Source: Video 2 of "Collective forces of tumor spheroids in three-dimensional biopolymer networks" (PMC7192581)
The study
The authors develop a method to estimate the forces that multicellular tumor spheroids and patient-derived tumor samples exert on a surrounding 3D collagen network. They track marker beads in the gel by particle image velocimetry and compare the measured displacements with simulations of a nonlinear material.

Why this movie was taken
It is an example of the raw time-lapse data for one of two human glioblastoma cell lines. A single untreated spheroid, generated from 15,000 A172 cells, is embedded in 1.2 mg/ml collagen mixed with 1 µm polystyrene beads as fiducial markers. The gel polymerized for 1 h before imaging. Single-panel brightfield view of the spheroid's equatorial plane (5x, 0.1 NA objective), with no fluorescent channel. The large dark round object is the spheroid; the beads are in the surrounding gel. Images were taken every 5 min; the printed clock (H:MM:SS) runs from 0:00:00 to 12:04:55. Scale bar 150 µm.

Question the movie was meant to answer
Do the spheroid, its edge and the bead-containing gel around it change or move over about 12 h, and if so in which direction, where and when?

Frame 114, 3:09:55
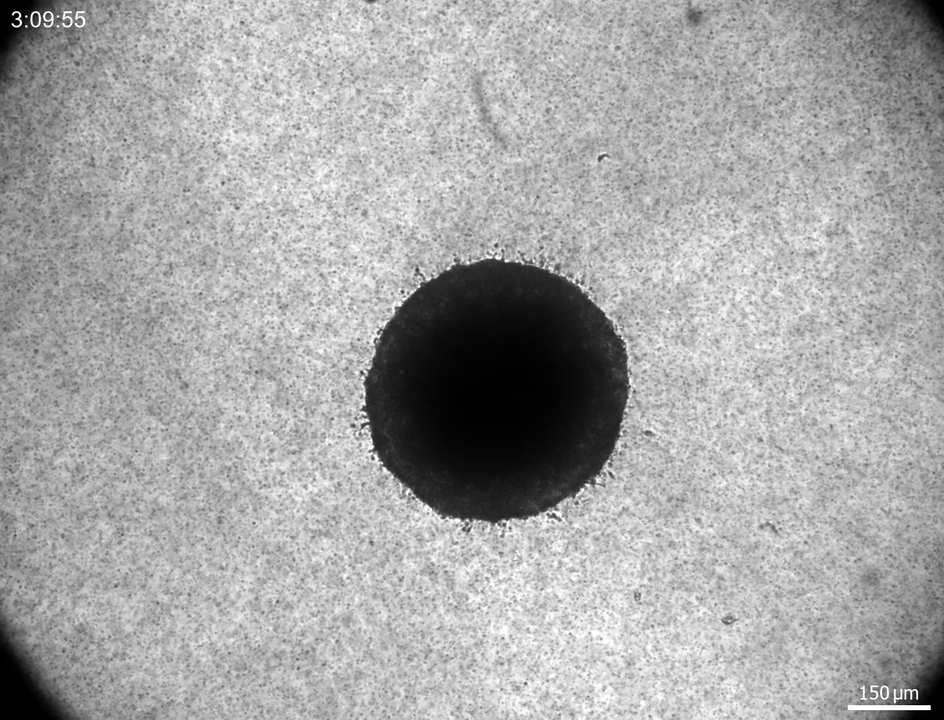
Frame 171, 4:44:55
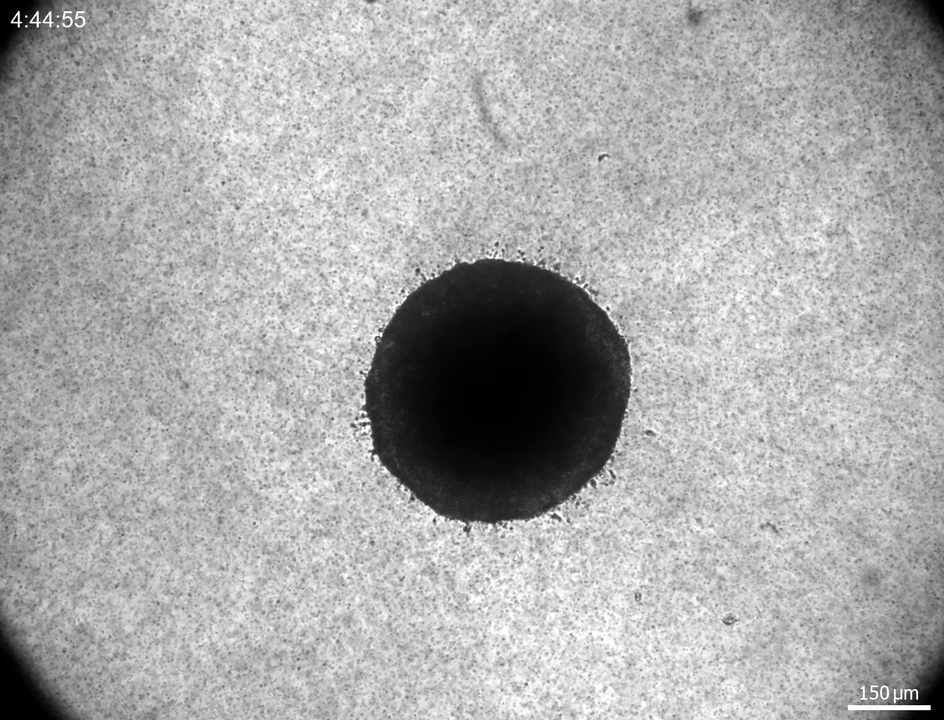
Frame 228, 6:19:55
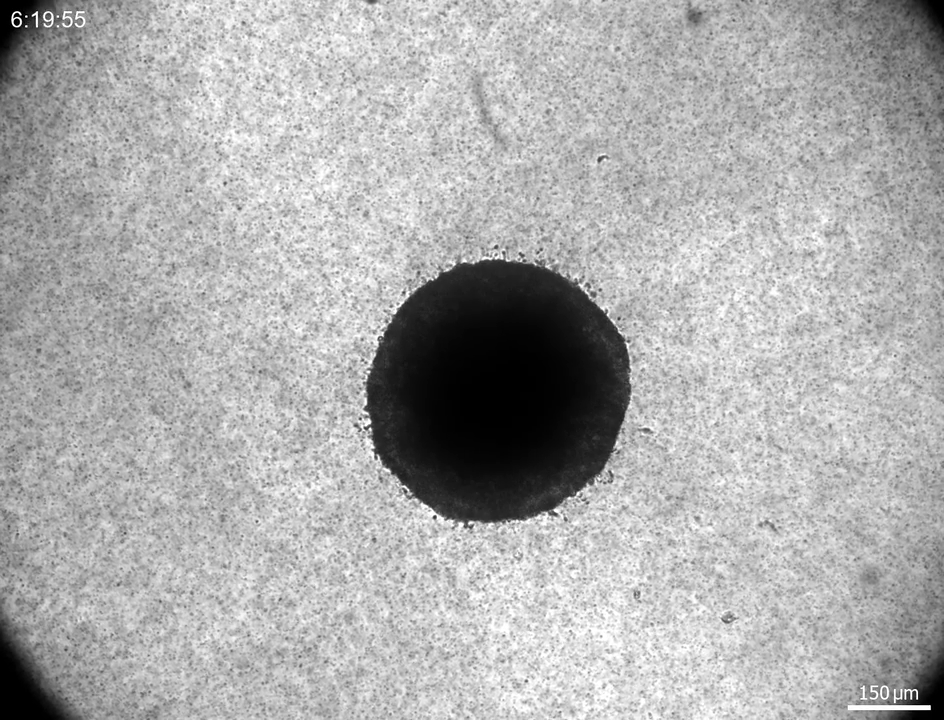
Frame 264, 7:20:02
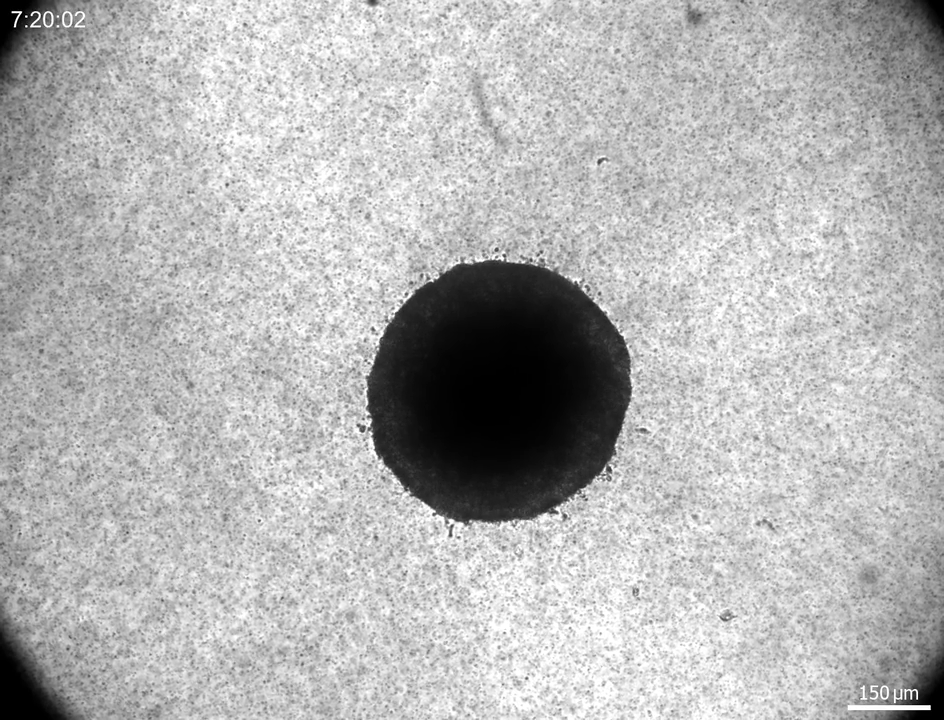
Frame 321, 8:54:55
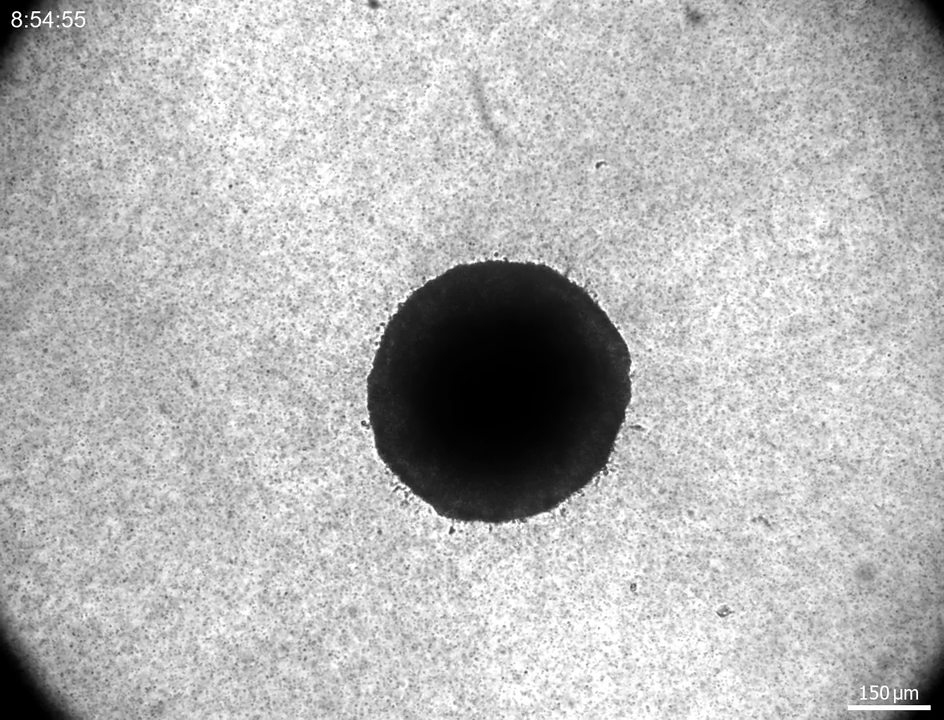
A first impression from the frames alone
Collective pull stops for nearly three hours, then restarts from rest and accelerates for several hours. Seen in frames (notes): the gel moves in by about 20 µm by 1:35. Inward motion fades at about 2:00 and stays absent or very slightly outward until about 4:45. It then resumes from every side and builds to more than 6 µm per hour at about 9:00-10:25. Established knowledge: passive creep under constant load normally slows, and strain-stiffening alone should give a plateau, so neither readily predicts a restart from rest. Inference: two contraction programmes may follow one another. The early one could be adhesion, surface tension or residual gel settling. The late one could be actomyosin hauling that cells switch on after sensing the matrix, perhaps through a slow change in contractile machinery. Cooperative failure of fibre bonds is a non-cellular alternative.

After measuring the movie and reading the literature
Glioblastoma spheroid's pull pauses, then restarts
One ball of A172 glioblastoma cells drags the surrounding collagen inward for two hours, stops (the gel even slips back about 2 µm) for about two hours, then pulls again for the rest of the movie; the source paper already reports this as a "2 h-resting period" of A172 spheroids.

In this movie one A172 glioblastoma spheroid pulls on collagen in two bouts with a rest between them. What causes the rest and the restart is untested: I found no inhibitor, killed-spheroid or cell-free control, and no second A172 movie. The source paper already reports the pattern.

I tracked bead texture in four rings after removing repeated frames and rigid drift. About 350 µm from the centre, gel moves inward 25.4 µm in 2.1 h, starting at about 21 µm/h. It moves back outward 1.8 µm until 4.0 h, then inward again, reaching about 7 µm/h near 10 h, easing to about 5 µm/h, and totalling 61 µm. Direct matching of 2:05 and 4:00 gives outward motion in 596 of 596 windows; of 4:00 and 6:00, in 0 of 596. All six sectors agree over these two-hour spans, though not in every half hour. Displacement falls with distance and sharpness shows no jump, but a slow z-shift is not fully excluded. The first reader was right, except that the rest is about two hours, not nearly three.

The pause with recoil is absent in 0 of 4 comparison movies' favour: none of the four opened shows it. One U87 spheroid moves gel inward at every hourly sample, two breast samples have no outward early interval, and Video 8's pressure rises steadily. One U87 spheroid under the same stated protocol is weak evidence against settling or warming.

The paper names a '2 h-resting period' of A172 spheroids and shades it in Figure 5f (n = 17). Individual traces flatten in four of four experiments, clearly in two and weakly in two; some dip slightly by eye. The authors infer a population-wide change in force, perhaps mediated by strain stiffening. The reader's 'two contraction programmes' cannot be decided here.

Spheroid swelling fits poorly. Radius grows 3 µm from 2 to 4 h, but it grew fastest at 1.0-1.5 h while gel moved inward 4.7 µm, and U87 swells more with no pause. Edge protrusions lengthen while the gel recoils (by eye), so their length does not track pull.

Nearest papers opened beyond the source: glioblastoma spheroids that draw gel inward while expanding (PMC11069407), and fibroblasts whose force rises then plateaus (PMC2764386). My best account, inferred at about 0.55, is early pulling by surface cells to a force balance, then renewed pulling. What remains new is the size of one small recoil. I score it low.

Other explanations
1. Spheroid swelling pushes the gel out during the pause. For: radius grows 3.0 µm over 2-4 h while the gel recoils 1.8 µm, and growth ends near the restart. Against, measured: growth was fastest at 1.0-1.5 h (+1.32 µm) while the gel moved inward 4.7 µm, and growth continued at 4.0-5.0 h while the gel moved inward; U87 grows from 226 to 257 µm with gel inward throughout; the outline may include edge cells. 0.08 as main cause of the recoil. 
2. Phase one passive (surface tension, poroelastic flow). For: radius fell 1.5 µm in the first 30 min. Against: it rose from 0.5 h on while the gel still moved in by another 13 µm. No inhibitor test. 0.14. 
3. Gel settling, warming or medium addition just before imaging. Against: 1 U87 and 2 breast movies show no outward pause; 11 Pa missed before the 60-min start in one breast spheroid. For: no cell-free gel; experiment-to-experiment variation in A172 traces; the movies are not known to share a dish. 0.12. 
4. Neighbouring spheroids: 3-7 share a dish and could pull on the same gel. Isotropic, centred motion argues against. 0.04. 
5. Camera, focus or drift artefact: 596 of 596 windows by direct match, no sharpness jump; slow z-shift not excluded. 0.04. 
6. Fibre-bond failure under constant load: not testable; 0.03.

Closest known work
PMC7192581 (opened; source paper, and nearest): same cell line, gel and experiment; reports and plots the rest and restart. Left as new: only the measured size of the recoil (1.8 µm, 1 spheroid) and the radius trace, and slight dips may already be visible in its Fig. 5-supp 2a. 
PMC11069407 (opened): glioblastoma spheroids draw collagen inward early even when the spheroid expands; explained by surface tension, cell-matrix interaction and poroelastic flow. Differs: YU252 treatment; no pause and restart in the passages read. 
PMC2764386 (opened, passages): dispersed fibroblasts, fast force rise over about 6 h of spreading, then plateau; no restart in the passages read. 
PMC11078555 (opened, one passage): collagen displacement by tumour explants; A172 search returned nothing. 
PMC4896628, PMC7854660, PMC4791242 (search abstracts only, not opened): spheroids pulling on collagen before or during invasion.

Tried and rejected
Stage drift (fitted out); abrupt focus change (sharpness varies smoothly); accumulation error (direct matching gives the same recoil); one-sided motion (6 of 6 sectors over 2 h); duplicate frames (removed). Static dust as camera reference failed, match fell to about 0.3. One direct-matching run crashed and was repeated. Swelling as cause of recoil: weakened by timing. My earlier statement that the recoil is too small to judge in the paper's plots is withdrawn: enlarged traces show slight dips by eye. Videos 4 and 12 were measured in pixels per step, not µm/h; Video 8 was a rough colour reading.

